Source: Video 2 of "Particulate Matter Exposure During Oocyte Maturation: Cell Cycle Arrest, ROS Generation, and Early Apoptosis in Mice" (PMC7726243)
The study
The authors culture germinal vesicle (GV) stage oocytes from CD-1 mice with or without PM10, an air-pollution dust (particles under 10 µm), and test how it affects meiotic maturation in vitro.

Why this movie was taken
It follows cyclin B1, a subunit of maturation-promoting factor, in a living oocyte exposed to PM10 (5 mg/mL in the matching figure); Movie 1 is the untreated control. The supplement's wording mixes control and PM10; file order and the main text point to PM10. The oocyte was injected with mRNA for cyclin B1-GFP (green; brightness reports cyclin B1 level) and H2B-mCherry (red; chromatin), held at GV stage with milrinone, then washed free of it. Left panel: GFP and mCherry; right panel: the same merged with DIC (gray). One frame every 5 min, 0 to 12 h after meiotic resumption; time is printed in the frames. Stated scale bar 20 µm.

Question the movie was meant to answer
How do cyclin B1-GFP level and the chromatin behave over 12 h in an oocyte matured with PM10?

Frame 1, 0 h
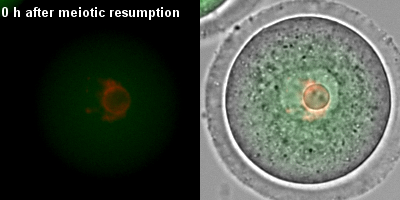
This fully grown mouse oocyte is still in prophase I arrest, or only just leaving it. Its germinal vesicle (GV) persists as a smooth, granule-free zone with a large round nucleolus inside. H2B-mCherry marks chromatin ringing that nucleolus, with clumps beside it and a few separate foci. This surrounded-nucleolus arrangement is, from other work, typical of transcriptionally silent oocytes competent to mature. The zona pellucida encloses the cell, and no polar body is evident.

Milrinone blocks the phosphodiesterase PDE3A, keeping cAMP and PKA activity high and CDK1 restrained. After washout, cAMP normally falls and CDK1–cyclin B1, the maturation-promoting factor, becomes active, dissolving the GV and condensing the bivalents. Cyclin B1 then accumulates while a spindle forms. Once kinetochore attachments quiet the spindle checkpoint, APC/C-Cdc20 destroys cyclin B1 and securin, allowing homologues to separate and a polar body to form, usually 8–10 h after GV breakdown.

Cyclin B1-GFP is now faint and diffuse, with no strong nuclear concentration, giving a low baseline; because it comes from injected mRNA, its later level will reflect translation minus destruction. The experiment asks whether, under PM10, the oocyte builds up cyclin B1 and then degrades it in step with chromosome segregation.

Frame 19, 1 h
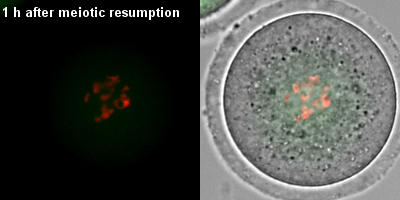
The oocyte has left prophase arrest: germinal vesicle breakdown (GVBD) occurs about 40 min into the movie, so CDK1 became active enough despite PM10. Just beforehand, cyclin B1-GFP over the GV rises from a few percent to about 12% above the surrounding cytoplasm. This fits nuclear entry of cyclin B1, which in other mouse oocytes precedes GVBD (PMC5394759), although blur makes the size uncertain. GV outline and nucleolus then vanish together within a single 5-min step, probably as CDK1 phosphorylates lamins and nucleolar proteins.

The chromatin first draws into a compact crescent where the nucleolus was, then resolves into brighter, separate clumps over a wider area. The condensing bivalents are individualising; one small ring could be a bivalent with two chiasmata. Their spreading fits early prometaphase, when, in other mouse oocytes, a growing microtubule ball pushes chromosomes outward; microtubules are unlabelled here.

Cyclin B1-GFP falls to about half its starting brightness. APC/C-Cdh1, active in early prometaphase I in other mouse oocytes (PMC3659288), could cause this, but the neighbouring oocyte dims in parallel, by about a third, so bleaching or changing illumination probably contributes. With chromosomes unaligned, this is not the anaphase drop.

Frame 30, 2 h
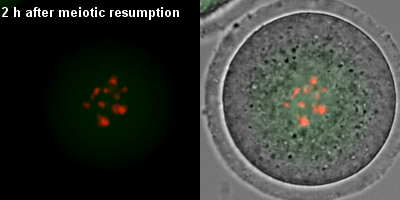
The oocyte remains in prometaphase I, compacting its chromosomes while its cyclin B1 level stays low. H2B-mCherry resolves from irregular, partly joined strands into smaller, smoother bodies with clear gaps, as expected when condensin, under sustained CDK1 activity, shortens and stiffens the bivalents. The small ring closes gradually over the first half of the interval into a solid mass; a bivalent compacting or turning out of the focal plane would both do this. Fewer bodies are visible than the 20 bivalents a mouse oocyte carries, so some must overlap or lie out of focus.

The chromosomes shift only slightly and stay scattered, with no plate or clear spindle axis, which is normal this early, when acentriolar microtubule organising centres are still being sorted into poles.

Cyclin B1-GFP stops falling and ends about a third brighter. Nearly all of that gain comes in a short step near 2 h that the neighbouring oocyte partly shares, so imaging may add to it, and the level is then flat. The neighbour ends slightly dimmer, however, so this oocyte is probably beginning to replace cyclin B1, perhaps as APC/C-Cdh1 activity wanes; sustained accumulation is not yet evident.

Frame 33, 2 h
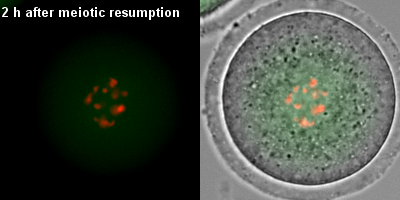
Cyclin B1 now begins to accumulate faster than the oocyte destroys it, as expected for prometaphase I. Cyclin B1-GFP brightens at each 5-min step, by about 40% over 15 min, throughout the central cytoplasm and between the chromosomes, with no obvious concentration on chromatin. The neighbouring oocyte brightens only slightly, so an illumination change cannot explain most of it. This is the first clear sign that synthesis has overtaken APC/C-driven destruction. In other mouse oocytes, the main wave of cyclin B1 translation also begins after GVBD, at about 2–4 h, and depends on CDK1 (PMC5658433), although this reporter's mRNA was injected and may be regulated differently. The reporter shows cyclin level rather than kinase activity.

The chromosomes rearrange locally rather than align. Two bodies on one flank draw together, a compact cluster opposite opens into a short arc, and the set becomes a rounder, looser ring around a smooth, granule-poor centre. Growing microtubules probably push bivalents toward the surface of a central ball that excludes organelles, an early step toward the prometaphase belt; rotation or focal shift could contribute. No plate or segregation is visible.

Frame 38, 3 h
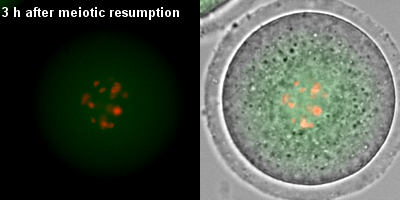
The oocyte keeps accumulating cyclin B1 in prometaphase I. Cyclin B1-GFP brightens gradually through the cytoplasm over about 25 min, with no sudden jump, so synthesis still exceeds destruction under PM10. The signal remains diffuse, with no clear enrichment on chromosomes, and gives no sign yet of the APC/C-Cdc20 activity that would trigger anaphase.

The bivalents are being repositioned without being aligned. On one flank, the outermost body moves inward until it overlaps its neighbour; elsewhere a broad cluster resolves into a compact round body beside a blurred one, and a small body separates from the basal arc. These short, differently directed shifts suggest local pushing and pulling by microtubules and motors rather than rotation of the whole set, although the blurred chromatin shows that some bivalents are moving through focus. The loose ring around the granule-poor centre persists, consistent with a spindle not yet clearly bipolar, which is unremarkable at this stage.

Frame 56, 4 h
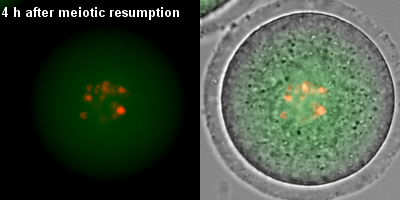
The oocyte continues to build cyclin B1 while its bivalents move more vigorously, still in prometaphase I. Cyclin B1-GFP brightens gradually across the cytoplasm over about 90 min, so translation still exceeds destruction and there is no sign of an anaphase-type drop.

Individual bivalents now take opposing paths. One on the flank curves into a hook, separates from its neighbour and travels outward, then stays out at the edge as a small horseshoe. Meanwhile, a small body beside the basal group moves inward across the set, and the basal group itself merges with the bright lateral body into one dense cluster. Opposite travel by neighbours cannot come from rotation of the whole set, so microtubule motors and changing kinetochore attachments are probably moving them separately. The horseshoe could be a bivalent bent by chiasmata, or just its viewing angle.

The chromosomes end as an uneven row and a lateral cluster around a sparse centre, perhaps a prometaphase belt seen obliquely. They have not formed a plate, so an active spindle checkpoint would be expected to restrain APC/C-Cdc20.

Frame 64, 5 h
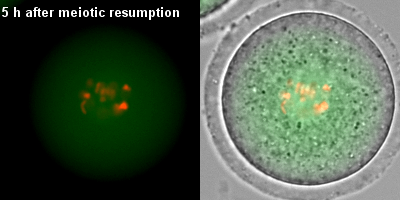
The oocyte is still in prometaphase I, but some bivalents now look as if they are coming under tension. The outlying horseshoe opens within about 15 min into a longer, shallow arc and stays extended, then drifts back toward its neighbour. Opposing pull on its homologous kinetochores, resisted by chiasmata, would stretch it this way, although turning in the optical plane could look similar. The blurred mass in the row opposite later resolves into short rods lying roughly parallel to one another and to the arc, perhaps an early sign of a shared spindle axis.

Alignment remains unstable. The dense lateral cluster separates into two bodies, then draws together again, as overlapping bivalents would while their attachments are still being corrected. No plate has formed.

Cyclin B1-GFP edges upward across the cytoplasm, so synthesis still slightly exceeds destruction, and APC/C-Cdc20 is probably still held back by the spindle checkpoint.

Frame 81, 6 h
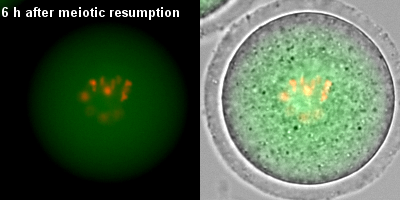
The oocyte, still in prometaphase I, is organising its bivalents into a clearer ring while cyclin B1 keeps accumulating. The lateral cluster splits early: one part travels along the flank toward the row and later lies in an elongated chain, while the rest stays basal and blurs as it leaves focus. With one side sharp and the other blurred, the ring is probably a prometaphase belt tilted to the optical plane. Rods in the row become more distinct and roughly parallel, then splay slightly. The smooth, granule-poor zone lies inside the ring and also beyond the row, as expected if an unlabelled spindle extends through the belt.

The shallow arc shortens into a compact body within about 45 min, so any stretch there was transient, or it simply turned. No tight plate forms, and the set stays near the cell centre.

Cyclin B1-GFP rises gradually throughout the cytoplasm, giving no sign that APC/C-Cdc20 has begun destroying it.

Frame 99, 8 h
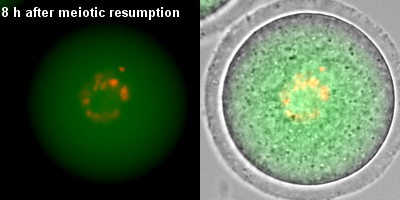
The oocyte is still in prometaphase I, and one bivalent is now failing to stay with the rest. A small, blurred H2B-mCherry body at the end of the row moves outward over about 45 min, sharpens, and remains stranded beyond the ring, at the edge of the granule-poor zone. Its neighbours stay put, so it is probably being pulled poleward by microtubules through an incorrect attachment. A single homologue that has lost its partner is also possible.

The other chromosomes become a rounder, more continuous ring. Two bodies on the flank merge into one compact mass, and the basal arc sharpens and spreads, so the belt is probably turning to face the viewer. A metaphase plate seen end-on could look similar, but the stray body shows that alignment is incomplete.

Cyclin B1-GFP stays high, with at most a slight rise. APC/C-Cdc20 has therefore not visibly begun net destruction; an unattached kinetochore would help restrain it, although in other work mouse oocytes tolerate a few misaligned bivalents.

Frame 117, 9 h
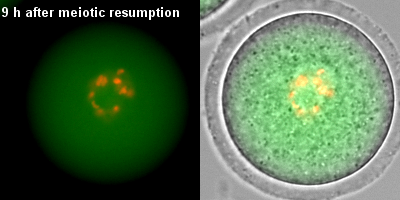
The oocyte remains in prometaphase I, drawing its bivalents into a tighter ring without completing alignment. The central opening narrows gradually, mainly because the flank opposite the lateral group moves inward, and the basal arc resolves into separate compact bodies. The belt is probably tightening as bivalents attach and move closer to the spindle axis, although a change in tilt could contribute.

The stray chromosome is no longer so isolated. It approaches the ring over the first 45 min, nearly touching its neighbour, but then stays just outside and ends as a short hook. This suggests a mobile, still correctable attachment rather than permanent loss at a pole; the hook cannot show whether it is a whole bivalent or a single homologue.

Cyclin B1-GFP still climbs, by about an eighth, while the neighbouring oocyte's signal does not, so synthesis continues to exceed destruction. In other mouse oocytes, excess cyclin B1 starts to be destroyed in late prometaphase, before alignment is complete (PMC6416240); no such decline has begun here. GVBD was 9 h ago. The study's untreated control, at the same clock time, has already lost its cyclin B1-GFP and separated its homologues, so this oocyte is running late, although one cell of each kind cannot show that PM10 is the cause.

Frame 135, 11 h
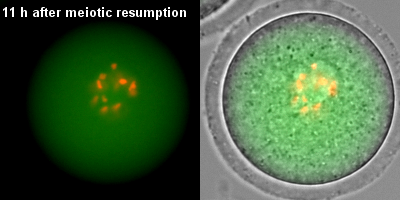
The oocyte is still in prometaphase I, and its chromosome ring is now losing order. The tightening I described at 9 h was therefore temporary rather than progress toward a plate. One bivalent gradually separates from the basal arc and moves into the central opening, while blurred chromatin also appears there from another focal level. The cluster opposite resolves into a sharp rod beside a fainter body, and the lateral pair merges, then elongates. The two basal bodies become roughly parallel rods, which may reflect tension along a local spindle axis or simply turning.

The stray chromosome loses its hook shape, compacts and drifts outward again over the second half of the interval, so its attachment probably remains uncorrected.

Cyclin B1-GFP stops climbing and levels off from about 10 h, so synthesis and destruction, or reporter production and bleaching, now roughly balance. The neighbouring oocyte does the opposite: its cyclin B1-GFP fades and, over the last 45 min, falls almost to nothing while its edge stays in place. It has therefore probably activated APC/C-Cdc20 under the same conditions. Here, about 10.5 h after GVBD, homologues have not separated and no polar body has formed. Spindle checkpoint signalling from poorly attached kinetochores could be restraining APC/C-Cdc20; checkpoint proteins are unlabelled, so this remains inference.

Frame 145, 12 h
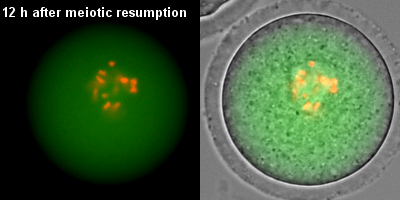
The oocyte ends the 12 h still in prometaphase I, with high cyclin B1 and unaligned chromosomes. Cyclin B1-GFP stays diffuse and level, homologues have not separated, and no polar body forms about 11 h after GVBD. This strengthens the case for a delay before anaphase, with APC/C-Cdc20 probably still restrained by the spindle checkpoint. The neighbouring oocyte, by contrast, has no visible cyclin B1-GFP left, and its edge begins to indent.

The bivalents keep making small local adjustments. A rod on one flank swings to a more oblique angle, the two basal rods sharpen and draw closer, and the lateral mass resolves into two compact bodies. Microtubules therefore probably still pull and turn them, though focus shifts may contribute. The stray chromosome jitters but remains outside the ring, and another body stays within the opening.

Under PM10, this oocyte resumed meiosis and accumulated cyclin B1, but never visibly degraded it or segregated its chromosomes, whereas the study's untreated control had done both, and extruded a polar body, before 10 h. Permanent arrest cannot be distinguished from delay here, and excess cyclin B1-GFP or imaging stress could contribute. If the neighbour shared the dish and treatment, its loss of cyclin B1 suggests that PM10 does not block every oocyte.

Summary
A mouse oocyte leaves prophase I when CDK1–cyclin B1 becomes active. It should segregate its homologues once aligned bivalents quiet the spindle checkpoint and APC/C-Cdc20 destroys cyclin B1. This oocyte completed only the first part. At 0 h it held an intact germinal vesicle (GV), with chromatin ringing the nucleolus; after a slight nuclear gain in cyclin B1-GFP, GV breakdown occurred at about 40 min. Cyclin B1-GFP roughly halved by 1.5 h; APC/C-Cdh1 could explain this, but a neighbouring oocyte dimmed in parallel, so imaging probably contributed. From about 2.5 h it climbed steadily as synthesis overtook destruction, and it levelled off near 10 h. By 2 h the chromatin had condensed into separate bodies, which shifted individually around a granule-poor centre, probably driven by unlabelled microtubules. From about 5.6 h they formed an open ring resembling a prometaphase belt, and by 8 h one body was stranded outside. The ring tightened around 9 h, then lost order by 11 h. At 12 h chromosomes remained scattered, cyclin B1-GFP was still high, and no anaphase or polar body had appeared. The behaviour fits prolonged prometaphase I, probably maintained by checkpoint signalling.

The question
In this oocyte, cyclin B1-GFP dips until about 1.5 h, climbs from 2.5 h to about 10 h, and then stays level to 12 h, without an anaphase-type fall. Chromatin condenses and forms a loose ring, but neither aligns stably nor segregates. The untreated control (Movie 1) behaves differently: its cyclin B1-GFP peaks near 7.7 h and is lost by 9.3 h, just as homologues separate from a tight plate, and a polar body is out before 10 h. The contrast is clear, but it only partly answers what PM10 does. It compares one oocyte with one, this movie's treatment is inferred from ambiguous labelling, and this oocyte began with far more reporter than the control, so absolute levels cannot be compared. It cannot distinguish arrest from delay, nor show whether PM10, reporter overexpression or imaging caused it.

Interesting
1. A neighbouring oocyte loses its cyclin B1-GFP between about 10 and 11.25 h, slowly and then steeply, while its edge stays in place and the central oocyte stays bright. The course resembles the control's fall, so it probably activated APC/C-Cdc20, later than the control but under the same conditions. Confidence is moderate, since only a sliver is visible and its chromosomes are out of view; cell damage could also explain it. Wider-field imaging of many oocytes, scoring polar bodies, would test this.

2. One chromosome body stays outside the ring from 8 to 12 h, approaching and retreating. It could be a misattached bivalent or a separated homologue. Persistence is fairly certain; the cause is not. Kinetochore and Mad2 labelling, with three-dimensional imaging and a checkpoint inhibitor such as reversine, would discriminate.

3. The chromosome set barely leaves the centre. Its midpoint lies about 0.1 cell radius from the cell centre at 8 h and 0.16 at 12 h, whereas the control's plate is already about 0.45 radius away at 8 h. Spindle migration, which in other mouse oocytes depends on actin, may be impaired or not yet underway. The difference is clear for these two cells, though movement in depth is invisible. Microtubule and F-actin live imaging of many treated and control oocytes would test it.

